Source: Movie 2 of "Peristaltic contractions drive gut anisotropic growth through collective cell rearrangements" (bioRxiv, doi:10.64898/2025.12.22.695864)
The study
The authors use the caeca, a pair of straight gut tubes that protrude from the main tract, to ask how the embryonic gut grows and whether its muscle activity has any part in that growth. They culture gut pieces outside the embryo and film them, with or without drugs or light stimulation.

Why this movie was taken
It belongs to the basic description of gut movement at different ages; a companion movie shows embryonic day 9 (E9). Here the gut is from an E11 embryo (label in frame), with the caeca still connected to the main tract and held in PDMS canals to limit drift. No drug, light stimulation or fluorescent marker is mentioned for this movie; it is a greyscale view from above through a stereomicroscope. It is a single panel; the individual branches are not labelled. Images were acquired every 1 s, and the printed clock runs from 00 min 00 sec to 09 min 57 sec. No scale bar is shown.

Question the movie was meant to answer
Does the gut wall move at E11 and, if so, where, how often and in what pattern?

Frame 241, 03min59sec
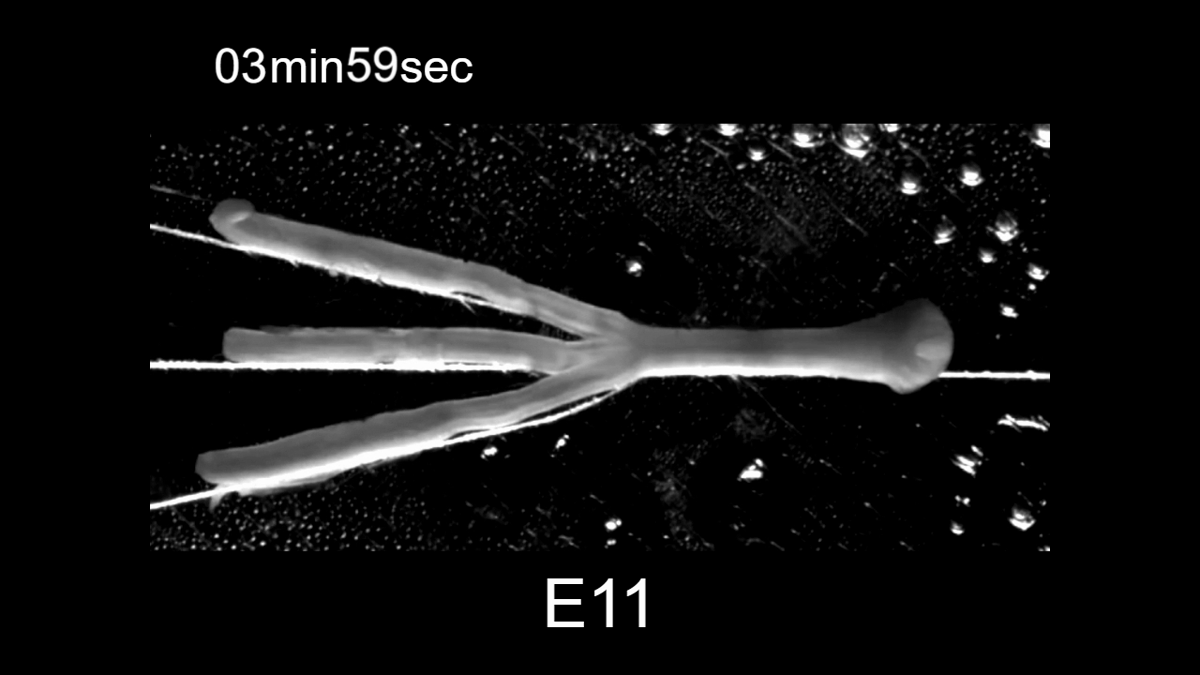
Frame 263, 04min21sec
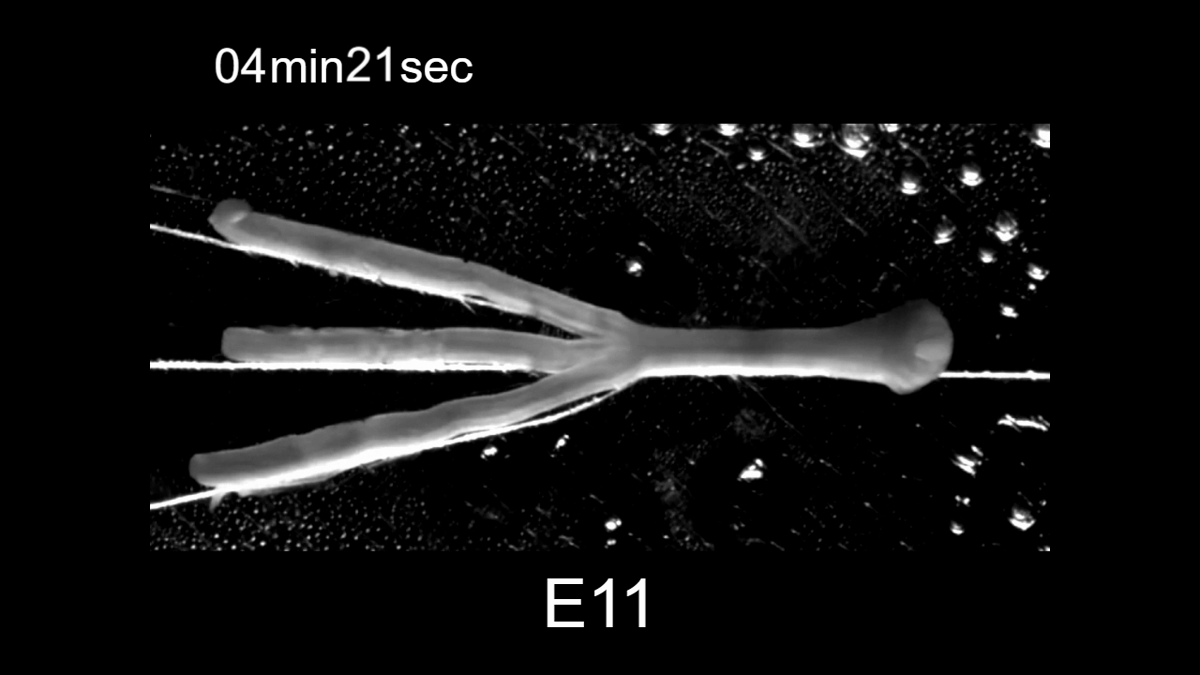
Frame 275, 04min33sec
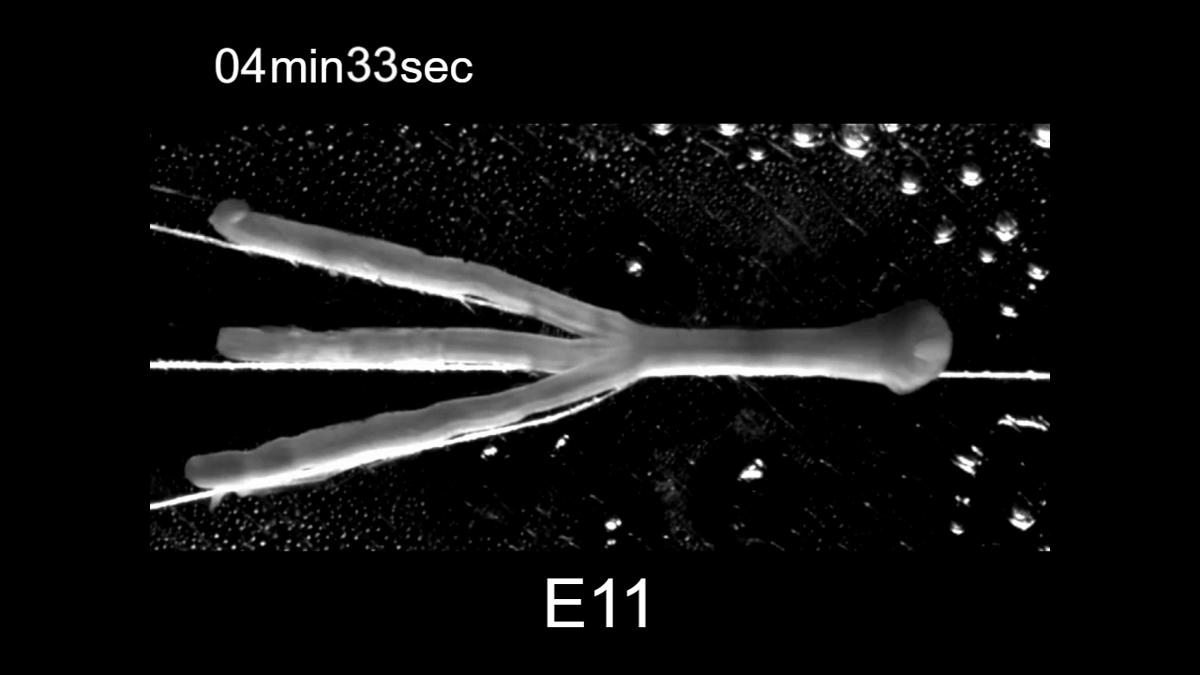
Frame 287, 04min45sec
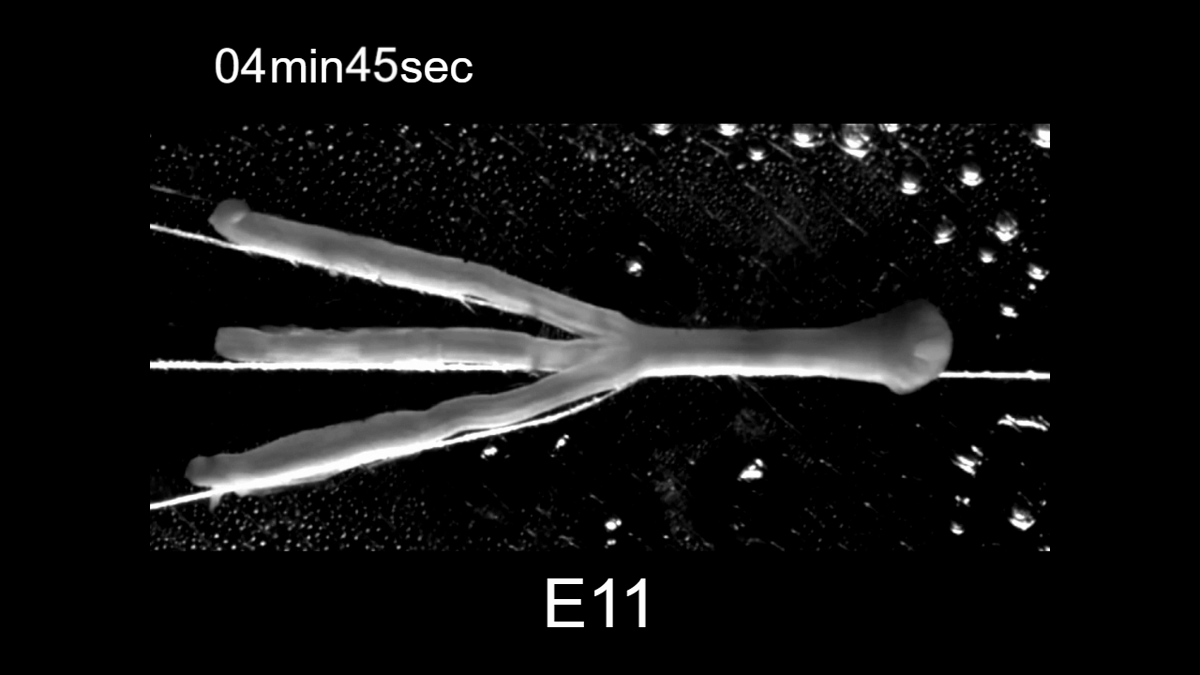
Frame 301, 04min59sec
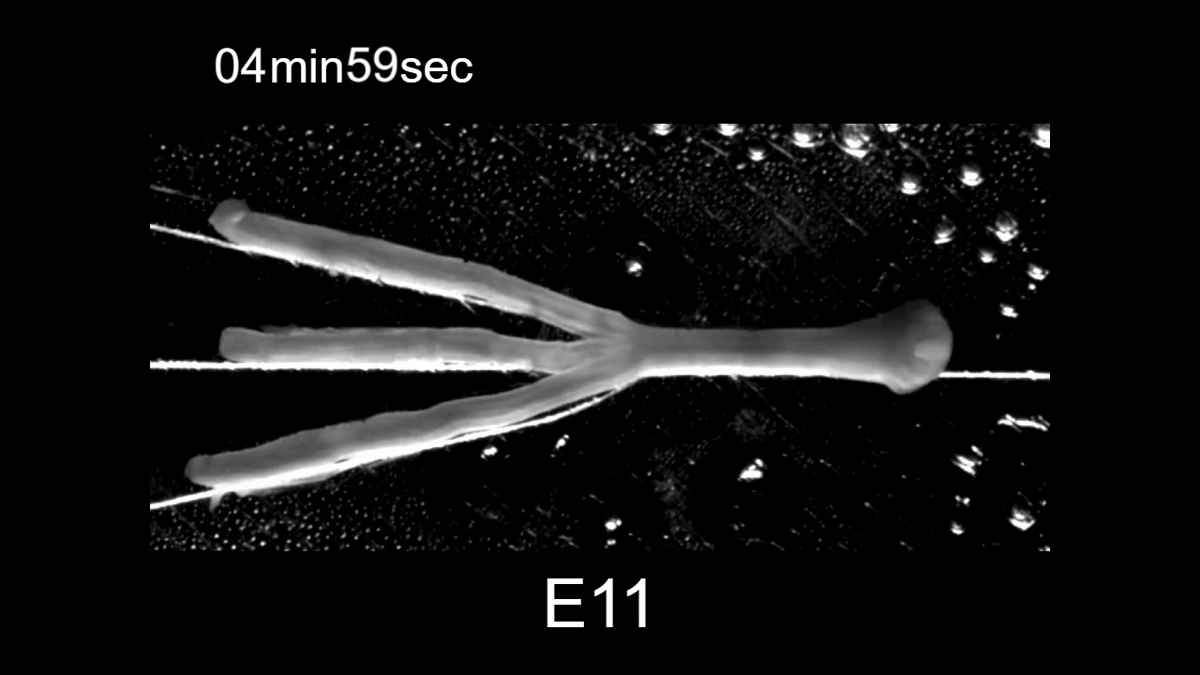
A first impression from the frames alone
Junction starts in both caeca fall on a shared spacing of about six seconds. Seen (notes made at full frame rate): starts within a burst are about 5-7 s apart in either caecum (03:00-03:12, 03:43/03:49, 03:47/03:53, 08:09/08:16/08:22/08:29). Starts at 05:03 and 05:09 in the folded-tip caecum are followed by 05:14, 05:20 and 05:26 in the second caecum, so one evenly spaced train seems to pass from one tube to the other. Most of these fronts die in the proximal half. Inference: a fast oscillator near the junction may feed both caeca, and the tubes conduct only some beats, as in conduction block. The irregular whole-tube waves would then come from a regular clock and a filter. Alternatively, each base has its own oscillator with a similar natural period.

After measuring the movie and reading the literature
Gut tube bases fire separate quick bursts
In this one embryonic chick gut the base of each caecum fires short bursts of contraction waves 4 to 8 seconds apart, with no sign that the two tubes share a regular clock, and 12 of 15 later waves in a burst die in the near half of the tube against 1 of 13 first or single waves.

The question was whether one fast oscillator at the junction feeds both caeca of this E11 gut. The decisive test, cutting a caecum off while recording, cannot be done from a movie, and there is only one E11 specimen.

The raw events are real. Kymographs show sharp fronts leaving the base and travelling outward, 14 in each caecum. The background is still, and compression flicker does not match the starts. Within eight bursts, starts are 4.1-8.2 s apart (mean 5.6 s, 15 intervals).

The shared train is not there. It joined two top starts to three bottom starts, but the top fired a third time at frame 317, between bottom starts at 315 and 320. All 28 starts together fit one period no better than randomly shifted bursts (p=0.76). The test would usually have seen a clock with up to 0.6 s of jitter, but not a looser one. Only the top fires at frames 100-200, only the bottom after 340. Bursts near each other in time are no commoner than chance (p=0.38).

Does bursting need the junction? Partly answered. Two isolated caeca fire groups from an end, but 8-14 s apart, and the isolated E10 base fired singly. The junction could therefore still quicken the rhythm. Earlier work found caecal waves autonomous and not left-right symmetric, with the most proximal segment as main origin.

The filter part of the idea survives as a description. Followers are slower than leaders (median 9.9 against 13.3 px/s), in 8 of 8 bursts, and 12 of 15 followers but 1 of 13 leaders are gone by mid-tube. The split is uneven: 8 of 8 in the top tube, 4 of 7 in the bottom. The cause is untested. If tissue were merely short of recovery time, shorter intervals should give slower fronts; they do not (rho -0.37, p=0.17), whereas order in the burst predicts speed (rho -0.71, p=0.003). Weakening through a burst is as good a reading. That waves vanish on the way is published; the order effect I did not find in what I read.

The source paper plots one E11 caecum and counts about 80 waves per hour, without burst timing; its kymograph matches neither tube here.

Verdict: real bursts, probably separate sources, known in kind. The 4-8 s re-firing, below the 10-60 s refractory time in a published model, and the decline by order deserve a count in more guts.

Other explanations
1. One junction clock feeding both caeca with conduction block (reader's reading): for, similar intervals, and isolated ends burst more slowly; against, start 317.2 falls between 314.9 and 319.7, p=0.76, long one-sided silences. About 0.08, mostly for a very jittery clock.
2. Loose slow coupling, one tube's burst prompting the other's: for, 5 of 14 bottom starts lie within 10 s of a top start; against, 3.8 expected under time shifts, p=0.38, and burst-onset period p=0.45. Low power; about 0.12.
3. Ileum or hindgut drive: for, ileal base contraction near frames 220-260; against, ileal activity is slow and does not follow base starts; hindgut signal is near noise, so it is poorly tested; published caecal autonomy. About 0.05.
4. Sliding, flicker or compression: excluded by travelling fronts and a still background. <0.02.

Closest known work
Nearest: PMC8874353 (opened). Same: right and left caecal patterns not symmetric at E8/E12, and wave number and direction largely unchanged after separation, so independence is known. Differs: no burst timing.
PMC11903454 (opened). Same: P1 as main origin; many waves vanish on the way. Differs: hourly counts; no seconds-scale bursts or speed by order in the passages read.
PMC9465477 (opened): simulation quoting a 10-60 s refractory time for chick intestine. Same: refractoriness. Differs: the base here re-fires after 4-8 s.
PMC5319669 (opened): gut motility E5-E9, annihilation on collision. Same: wave behaviour. Differs: younger.
PMC7817771 (abstract only): adult mouse contractions clustered into a minute rhythm. Same: clusters. Differs: nerve-dependent.
Left as new: 4.1-8.2 s re-firing at both E11 bases, and slowing and early death by order in the burst, in one gut.

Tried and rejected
One pooled clock (p=0.76); each caecum as a strict clock (top p=0.51, bottom p=0.08); a slow shared burst clock near 42.6 s that looked good by eye (p=0.45); burst coincidence within 10 s (p=0.38); ileal or hindgut pacing; matching Fig. 1e to either tube. Recovery time as the cause of slowing: interval does not predict speed. The automatic front tracker in a check gave other extents (followers dead by mid-tube 3/8 top, 1/7 bottom) because it jumped from followers onto the leader's front, for example giving the same 324 px to all four fronts of the first burst; it was replaced by peak counts at fixed distances, which agree with reading the map by eye. A rough antiphase in the overlaps (4 starts) is too little to judge.

